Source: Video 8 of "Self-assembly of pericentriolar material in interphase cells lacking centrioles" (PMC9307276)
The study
The authors remove centrioles from human RPE1 cells with the PLK4 inhibitor centrinone B (CentB), knock out chosen genes, and use imaging and simulations to study how PCM proteins and microtubule minus ends are organised.

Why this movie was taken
It tests a drug-inducible link between microtubule minus ends and a motor in a live acentriolar cell lacking AKAP450, CAMSAP2, p53 and the PCM protein pericentrin (PCNT). The cell transiently expresses 2FKBP-mCherry-CAMSAP2 (red; CAMSAP2 binds and stabilises minus ends) and FRB-GFP-GCN4-ppKin14 (green; a moss kinesin-14 fragment that moves towards minus ends). The heterodimerizer, a rapamycin analogue, couples FRB to FKBP. Left panel: merge, overlap yellow; middle: ppKin14; right: CAMSAP2, both single channels in inverted grey (signal dark). The cell was filmed for 10 min at 6 s intervals, then 100 nM heterodimerizer was added (label "add Rapa") and filming continued for about 95 min. Printed clock h:min:s, 00:00:00 to 01:45:36. Scale bar 5 µm.

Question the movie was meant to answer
Without pericentrin, does coupling CAMSAP2 to a minus-end-directed motor change the distribution of either protein, and if so how and when?

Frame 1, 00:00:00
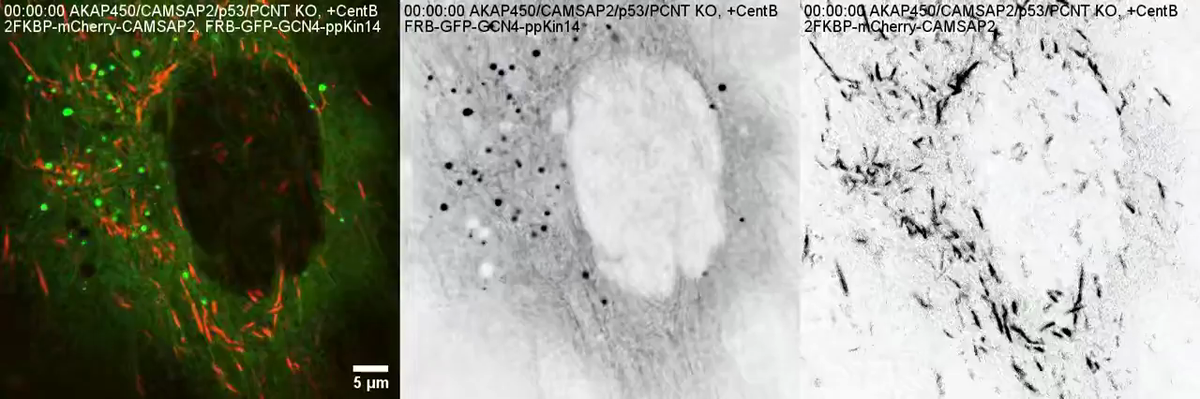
This interphase RPE1 cell has no centrioles, and it also lacks AKAP450, which normally anchors minus ends at the Golgi, and pericentrin, a PCM scaffold protein. Its microtubule minus ends therefore have no obvious common anchor. The expressed CAMSAP2 replaces the knocked-out protein: it binds free minus ends and, as known from other work, stays on the lattice as they grow slowly, forming stable stretches. Here it marks many separate rods, mostly one to a few micrometres long and pointing in different directions. They are spread around the nucleus, densest beside and below it, with local groups but no single focus, so the minus ends are dispersed and the network is non-radial.

The ppKin14 motor is mostly diffuse in the cytoplasm and excluded from the nucleus, with faint filamentous texture that suggests weak microtubule binding. Its bright round puncta are probably aggregates or vesicle-associated protein. They do not match the CAMSAP2 rods, and the merge shows little overlap, as expected before the heterodimerizer is added.

The drug should load many motors onto each CAMSAP2 stretch. Motors on one stretch could then walk along neighbouring microtubules toward their minus ends, pulling minus ends together. The test is whether this can gather them without pericentrin.

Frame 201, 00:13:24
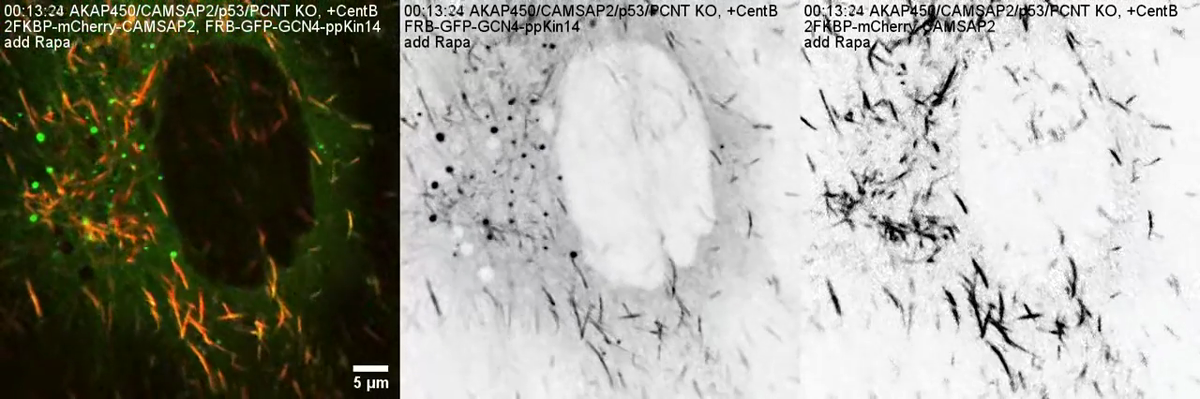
The heterodimerizer has loaded ppKin14 onto the CAMSAP2-coated minus-end stretches within a few minutes. Through the pre-drug period, the motor stayed diffuse while the CAMSAP2 rods shifted and reoriented but remained dispersed. About a minute after addition, the motor begins to trace faint rods below the nucleus. By 13:24 it marks rods around the whole nucleus, matching CAMSAP2 in the merge, and its cytoplasmic haze, steady for the 10 min before the drug, has just begun to fade. This is what FRB–FKBP capture of a soluble pool predicts, with much of the pool still to be captured. The round ppKin14 puncta persist without becoming CAMSAP2-rich, so that motor is probably in aggregates that exchange poorly.

Recruitment has come before any large-scale transport: the rods still point in many directions and have no common focus. The groups beside the nucleus look somewhat denser than at the start, but that began before the drug, so it cannot be credited to coupling. Each stretch now probably carries many motors able to pull on neighbouring microtubules, but convergence has yet to show.

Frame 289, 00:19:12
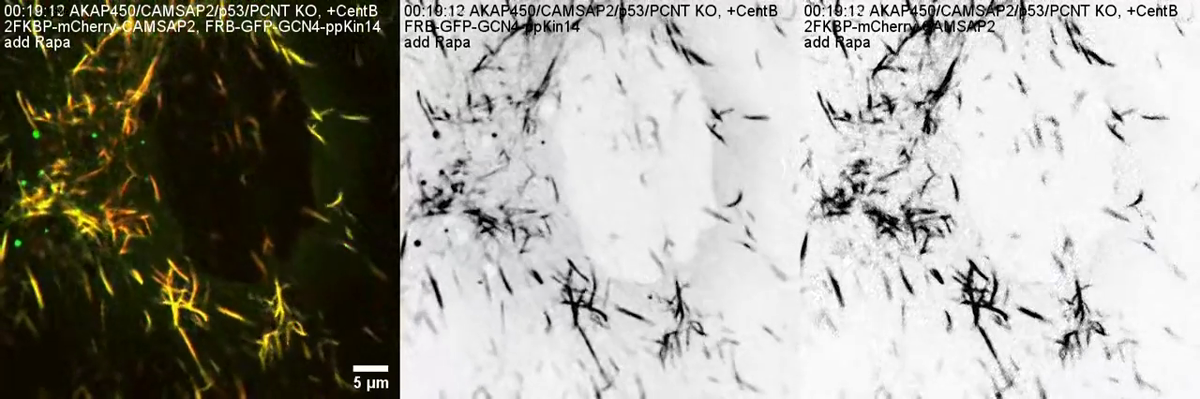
Minus ends have begun to gather locally, so motor loading is now followed by transport. Beneath the nucleus, neighbouring CAMSAP2 stretches join into a compact branched cluster. Toward its other side, a small star-shaped group and a long rod, separate at 13:24, merge by about 17 min into a second cluster, leaving few rods between the two. The group beside the nucleus also tightens, and isolated rods meet in V shapes.

Probably ppKin14 on one stretch walks along a neighbouring microtubule until their minus ends meet. Static crosslinking, through dimeric motors and paired FKBP sites, may then hold them together. Several foci form because only nearby microtubules can engage; there is still no single centre, and many rods remain apart.

ppKin14 now matches CAMSAP2 almost everywhere, and its soluble haze has dropped by roughly half since the drug was added, so capture is well advanced but not complete. Most round ppKin14 puncta have also gone, which weakens my earlier suggestion that they exchange poorly; they may release motor, or have left the focal plane.

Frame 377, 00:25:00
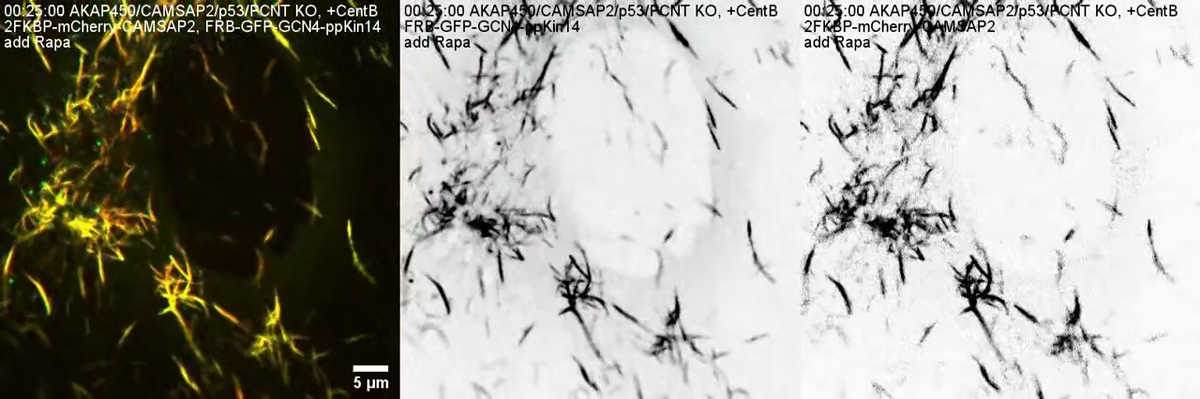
Local gathering continues, and the minus-end foci are tightening more than they are merging. In the largest group, beside the nucleus, neighbouring CAMSAP2 clumps close their gaps into a nearly continuous band. A separate rod at the nuclear edge moves about 3 µm over these minutes and meets the end of that band. Of the two clusters below the nucleus, the nearer becomes a compact star and the farther shortens from an elongated tree into a smaller star, with a chain of rods between them.

That pace is far slower than free ppKin14 motors walk in other work, so the limit is probably drag and opposing pulls on entangled microtubules.

On the far side of the nucleus, rods move into side-by-side and then end-to-end lines. The V-shaped contacts I noted earlier were therefore not all stable, and isolated rods may lack a dominant focus to join. ppKin14 still follows CAMSAP2, and its soluble haze and remaining puncta fade further. There is still no single centre.

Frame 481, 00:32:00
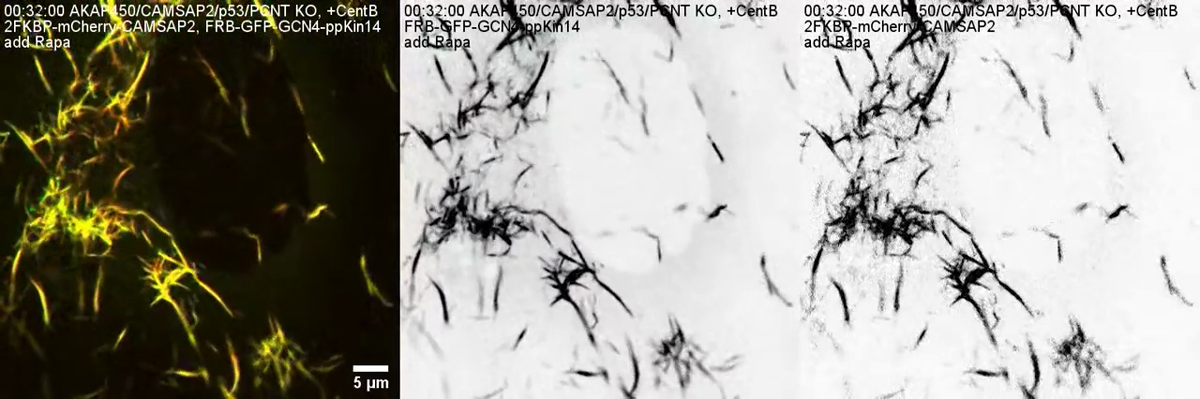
Separate minus-end foci are now becoming mechanically linked. By about 27:24, CAMSAP2 stretches at the end of the perinuclear band and on the near star join into a continuous arc several micrometres long. The arc bows at first, then straightens by 32:00 as the star reshapes into a wedge whose tip meets it. Over the same minutes the star moves roughly 2 µm toward the band, which stays in place. That suggests tension along the link, probably from ppKin14 on one stretch pulling on the microtubules of the other. The nucleus shifts the same way, but by less than 1 µm, so carriage by the nucleus is unlikely to explain all of it.

The rod chain toward the far star becomes a long arm of the near star, opening a gap. The far star moves the other way by 1–2 µm and grows rounder and looser, so the two stars are separating; opposing pulls, or microtubule arms splaying in the absence of a scaffold, could explain this.

Beyond the nucleus, two rods overlap side by side and leave one short rod, while others meet in a small cluster at the nuclear edge. Small-scale gathering therefore continues there. ppKin14 still matches CAMSAP2, with several foci and no single centre.

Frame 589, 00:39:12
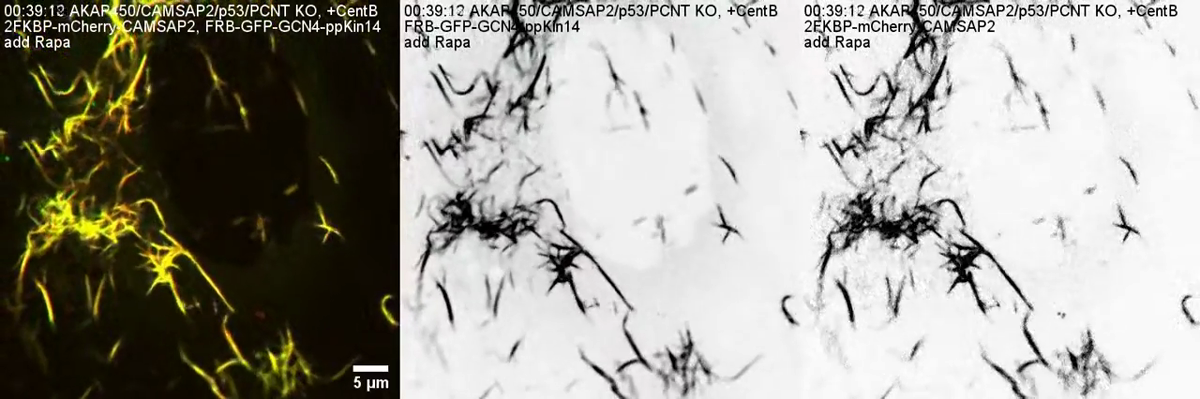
The motor-loaded network is now visibly under force, but its links are not all stable. The perinuclear band stays dense, and the near star tightens and moves about 2 µm closer to it, at the same slow pace as before (about 0.3 µm per minute). The CAMSAP2 arc joining them lasts until about 38:00, then parts by 39:12, leaving a hook on the band and the long arm by the star. A bundle may have slipped, or CAMSAP2 coverage may have been lost along it. Short strands beneath the arc already reach from band toward star, so the pull probably does not depend on the arc alone.

Several isolated stretches curl up: one loops above the band, and others bend into hooks beside the band and beyond the nucleus. Probably ppKin14 pushes a stretch along a neighbour while its leading end is held, so it buckles; cytoplasmic flow could contribute.

Beyond the nucleus, the small cluster at its edge becomes a multi-armed star. The far star stays splayed, with rods lined up at its side, and ends another 1–2 µm farther from the band. Local gathering still works without pericentrin, but the foci remain separate, and ppKin14 still matches CAMSAP2.

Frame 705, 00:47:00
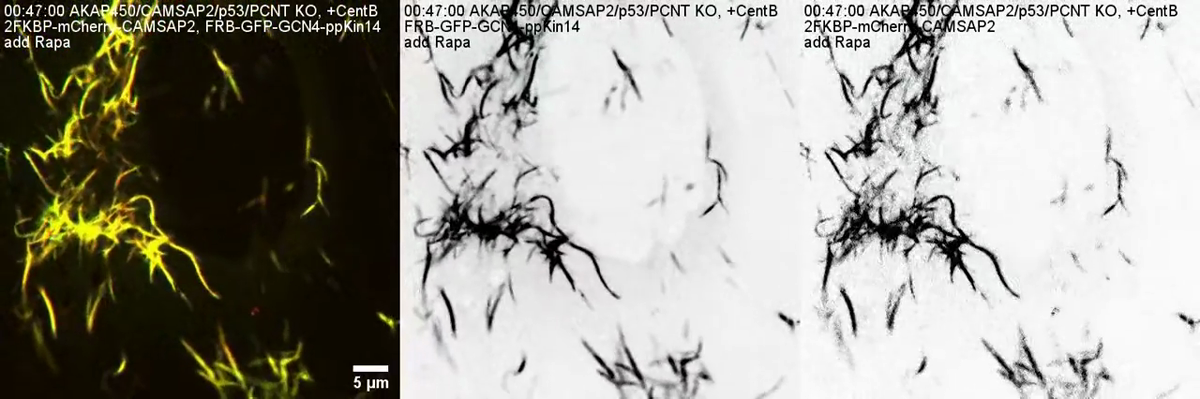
The perinuclear band and the near star now join into one minus-end assembly, the clearest merger of large foci so far. By 40:24 the CAMSAP2 hook on the band meets the star's long arm again, so the parting at 39:12 was brief. Shorter, more direct connections then fill the space beneath this bowed arc, and the star moves roughly 2 µm toward the band, whose middle condenses into a dense core. The star has closed at nearly the same rate since 25:00, so the extra bridges do not speed the pull; probably they share the load among more ppKin14 motors and keep the two foci joined when one link slips. The long arm bends as the star moves, perhaps because its outer microtubules resist.

Above the band, a dense clump joins a neighbouring V-shaped group. Elsewhere gathering fails: the far star opens into loosely spaced rods and drifts farther off, so the two stars, about 16 µm apart at 25:00, are now about 26 µm apart. The star beyond the nucleus unfolds into a line along the nuclear edge. Without pericentrin, minus ends can merge where they are dense, but sparse foci come apart. ppKin14 still matches CAMSAP2.

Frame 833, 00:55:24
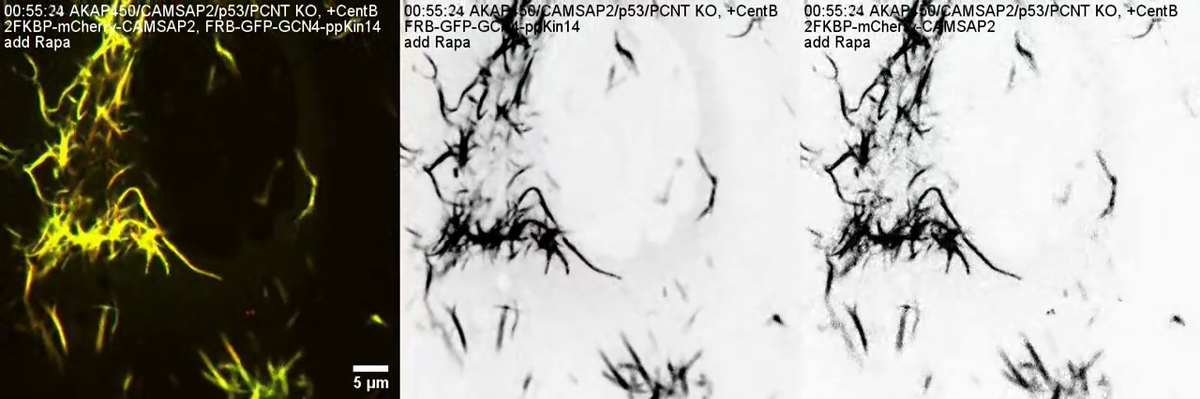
The merged minus-end assembly is consolidating: the near star draws level with the perinuclear band, and CAMSAP2 stretches fill the gap until the two form one dense, bar-shaped core. This merger has held throughout, unlike the earlier single-arc link. Many ppKin14 motors probably share the load across overlapping stretches, so one slipping bundle no longer breaks the connection. The arc beside the core narrows into a hairpin as its ends approach. The long arm first straightens, then swings outward with a curved outer part, consistent with a bundle pulled at its base while its outer microtubules meet drag.

Above the core, a clump condenses and a CAMSAP2 bundle bridges toward the band, but this bundle bends into an S rather than tightening, and the gap does not close. Contact alone is therefore not enough to pull groups together.

Beyond the nucleus, the line briefly branches, then realigns into one bent strand. The far star stays splayed. ppKin14 still matches CAMSAP2, giving one dominant focus without full convergence.

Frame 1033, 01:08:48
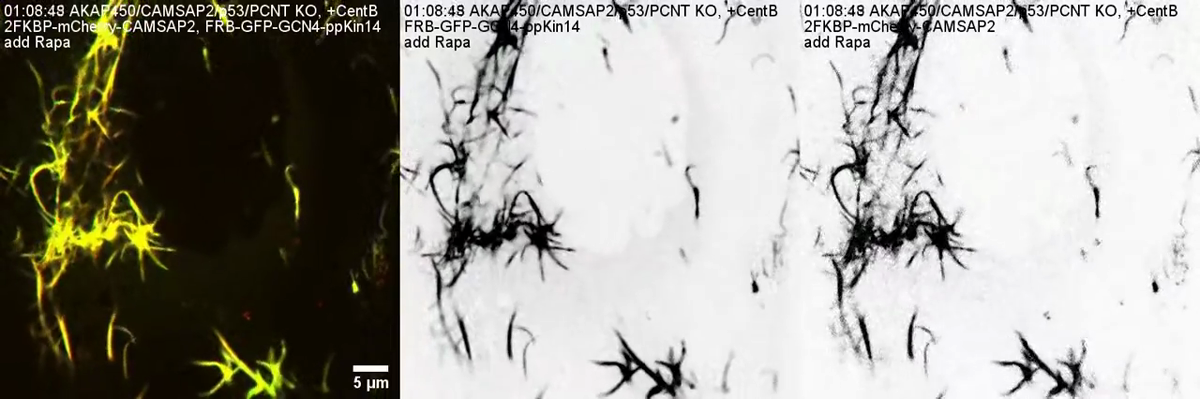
The main minus-end assembly now holds its place while it draws in its ends. Within about two minutes of 55:24 the star's long arm loses about half of its roughly 11 µm visible length: its outer tip travels about 3 µm toward the hub in under a minute while its base slides round the hub, and by about 01:00 only short spokes remain. This inward slide favours ppKin14 reeling the CAMSAP2 stretch in over loss of CAMSAP2 or tilting out of focus. The bar-shaped core also shortens, from about 20 to 17.5 µm, with both ends moving inward. Continued pulling is the likely cause, although the nucleus shifts toward the core by 1–2 µm and may crowd it.

Above it, the S-shaped bundle becomes a smooth bow by about 01:00 and stays bowed. A thin straighter strand later spans the same gap, without drawing the two groups together. Higher up, stretches line up into bundles leading to another dense group.

The part of the far star still inside the field regathers from loose rods into a few thick, joined arms, so the failure at 47:00 was reversible, even with sparse minus ends. Beyond the nucleus, the bent strand shortens into a small hooked one. ppKin14 still matches CAMSAP2: without pericentrin, coupling sustains compact minus-end clusters here, but not yet a single centre.

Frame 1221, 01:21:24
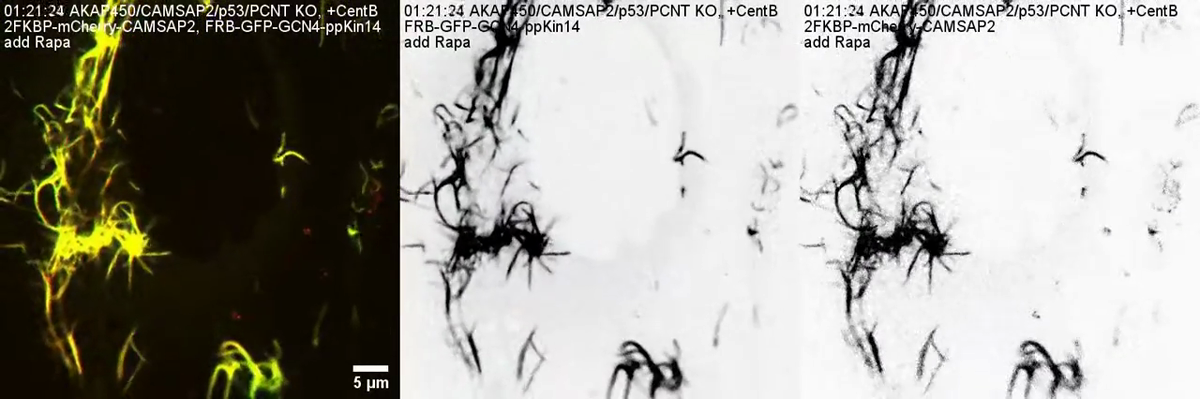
The main minus-end assembly is still compacting slowly: its bar-shaped core keeps its place but shortens from about 17.5 to 15 µm, mostly at the end away from the nucleus, while it fills in. The hairpin arc beside it shrinks into a low loop, as expected if ppKin14 keeps reeling CAMSAP2 stretches into the core, while the hub keeps its short spokes. The bow above the core persists. The thin strand beside it thickens and curves, but the gap stays open, so inward pull there is probably balanced by microtubule stiffness or anchorage.

The far star's thick arms bend progressively into arches by about 01:17 and stay joined, although its outer part lies beyond the field. They are probably buckling as motors push along bundles held at one end, so gathering here stores bending rather than making a tight aster.

Small groups still rearrange. Beyond the nucleus, the hooked strand branches, straightens by 01:19, then folds into a three-armed star, having moved about 5 µm along the nuclear edge. Below the core, two isolated stretches meet in an inverted V. ppKin14 still matches CAMSAP2: without pericentrin, the dominant cluster tightens, but the others have not converged on it.

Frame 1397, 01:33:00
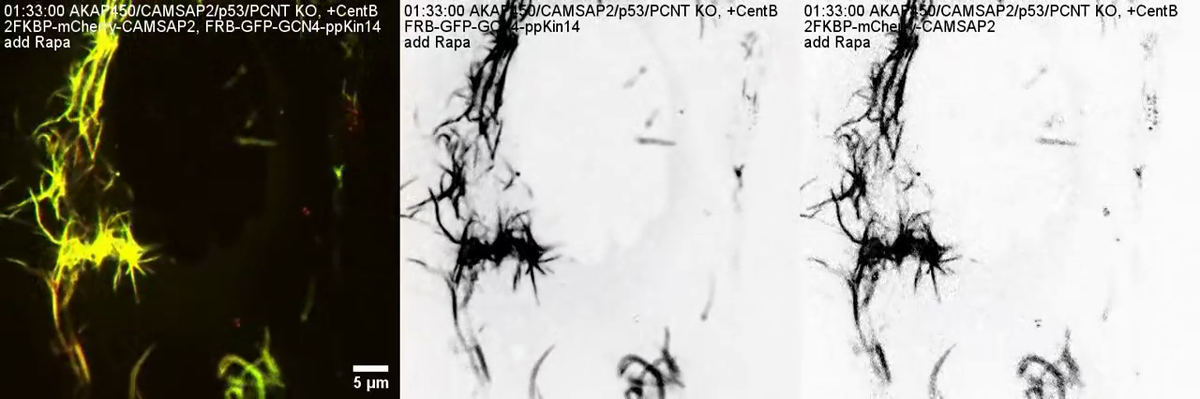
The dominant minus-end assembly keeps its place to within about a micrometre and is approaching a steady size: its bar-shaped core shortens only slightly more, from about 15 to 14 µm, while poorly connected groups keep turning over. The low loop beside it mostly disappears into short tufts by about 01:27, probably as ppKin14 draws that CAMSAP2 stretch in, although one end may simply have let go. The bow above the core remains, and the gap is still open. Higher up, stretches form straighter, nearly parallel bundles, some joining in V-shaped tips, so coupling there favours alignment over a compact focus.

The cell itself is changing shape: its margin beyond the nucleus retracts about 5 µm and the nucleus shifts 1–2 µm toward the core. The CAMSAP2-rich cytoplasm is therefore probably being squeezed as well as pulled.

The far star's arches, partly outside the field, curl further into overlapping loops, consistent with continued sliding of bundles that cannot shorten freely; their later dimming in both channels may be partly focal drift. The three-armed star opens within two minutes into a rod and small hook, then leaves a single rod that fades, so that gathering was transient. Below the core, the inverted V collapses into one curved strand by 01:27. ppKin14 still matches CAMSAP2, without a single centre.

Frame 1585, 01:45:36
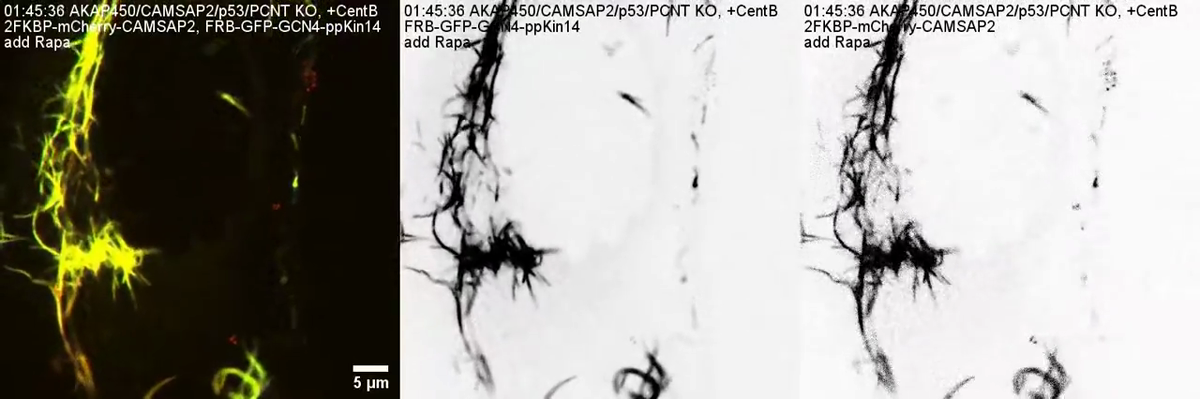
Minus-end groups above the core are now linking into a chain, while the core itself stays nearly put. CAMSAP2 stretches that formed a V condense into a forked bundle by about 01:43, and a ladder of short strands ties this to the group below. ppKin14 is probably still zipping neighbouring stretches together there, but the nucleus also moves about 1.5 µm toward this narrowing strip of cytoplasm, so crowding may help form the chain. The bow and the gap to the core persist, and the core keeps its length of about 14 µm, though its spokes look a little more splayed.

What remains in view of the far star tightens from loops into a thicker partial ring, cut by the edge of the field, so sliding bundles again curl rather than focus. A lone rod over the nucleus swings and briefly bends. Beyond the nucleus, the remaining strand and CAMSAP2-rich puncta lacking ppKin14 move about 6 µm inward together with the retracting cell margin, which points to cell-shape change rather than motor transport.

Here, without pericentrin, coupling redistributed both proteins: loading within minutes, clustering soon after, then merger into one dominant but incomplete focus, while a second large group moved away from it. Pericentrin's own contribution needs a matched control.

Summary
In this acentriolar cell, CAMSAP2 marks stabilised microtubule minus-end stretches that lack both the AKAP450 Golgi anchor and pericentrin. At 00:00:00 these are scattered, variously oriented rods, while ppKin14 is mostly diffuse with round puncta. The heterodimerizer, added at about 10 min, couples the two: ppKin14 starts tracing rods within about a minute and clearly marks them by 13:24, and its soluble haze is roughly halved by 19:12. Motors on one stretch then probably walk along neighbouring microtubules, drawing minus ends together. Several foci form by 19:12–25:00. The perinuclear band and nearest star link at about 27 min, close steadily at about 0.3 µm per minute, briefly lose their arc at 39:12, and merge by 47:00. The resulting core persists to the end and compacts from about 20 µm long at 55:24 to 14 µm by 01:33:00. Elsewhere, gathering is unstable: groups open, regather or curl, and the far star moves away, from about 16 to 26 µm from the near star between 25:00 and 47:00. By 01:45:36 groups above the core form a chain beside the nucleus, while the far star, partly outside the field, has become a partial ring. The system reaches one dominant focus but not a single centre.

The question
Yes: without pericentrin, coupling is followed by redistribution of both proteins, in two steps. ppKin14 moves first, from diffuse (00:00:00) onto CAMSAP2 rods (13:24). CAMSAP2 follows, from dispersed rods into local foci (19:12, 25:00), a merged assembly (47:00) and a persistent, slowly tightening core (from 55:24), with ppKin14 matching it almost throughout. Convergence stays incomplete at 01:45:36. In another acentriolar AKAP450 knockout cell of the study, with no motor link, CAMSAP2 rods stay scattered for hours, which fits a role for the motor, though that cell is not matched. The movie answers "if" and "when" clearly for this cell, but "how" only partly. Microtubules are not labelled, so sliding is inferred, some perinuclear grouping began before the drug, and late in the movie the far cell margin retracts by about 11 µm as the nucleus shifts toward the core, which may crowd the stretches together. Pericentrin's own contribution needs matched pericentrin-containing cells; vehicle and motor-dead controls are also needed.

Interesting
1. Bundles curl instead of focusing. The far star bends into arches (01:21:24) and then a partial ring (01:45:36). Motors may slide bundles whose ends are held, or whose length prevents compaction. The curling is clear, although part of the star lies outside the field; the cause is only moderately likely. Test: label microtubules and plus ends, and compare motor-dead ppKin14.

2. Round ppKin14 puncta mostly vanish after coupling, without becoming CAMSAP2-rich. They could be reversible assemblies that dissolve as the soluble motor is depleted. Low to moderate confidence, because focus changes or bleaching could contribute. Test: z-stacks and FRAP before the drug, plus drug treatment without the FKBP partner.

3. Foci last where stretches are dense (the core, from 47:00) but turn over where they are sparse (beyond the nucleus). The near star closed on the band at almost the same rate before and after extra bridges formed (25:00–47:00), so overlaps may hold foci together by sharing load more than they speed the pull. Moderate confidence, from one cell. Test: vary CAMSAP2 and motor levels, measure focus lifetime and closing speed against local density, and compare with simulations.

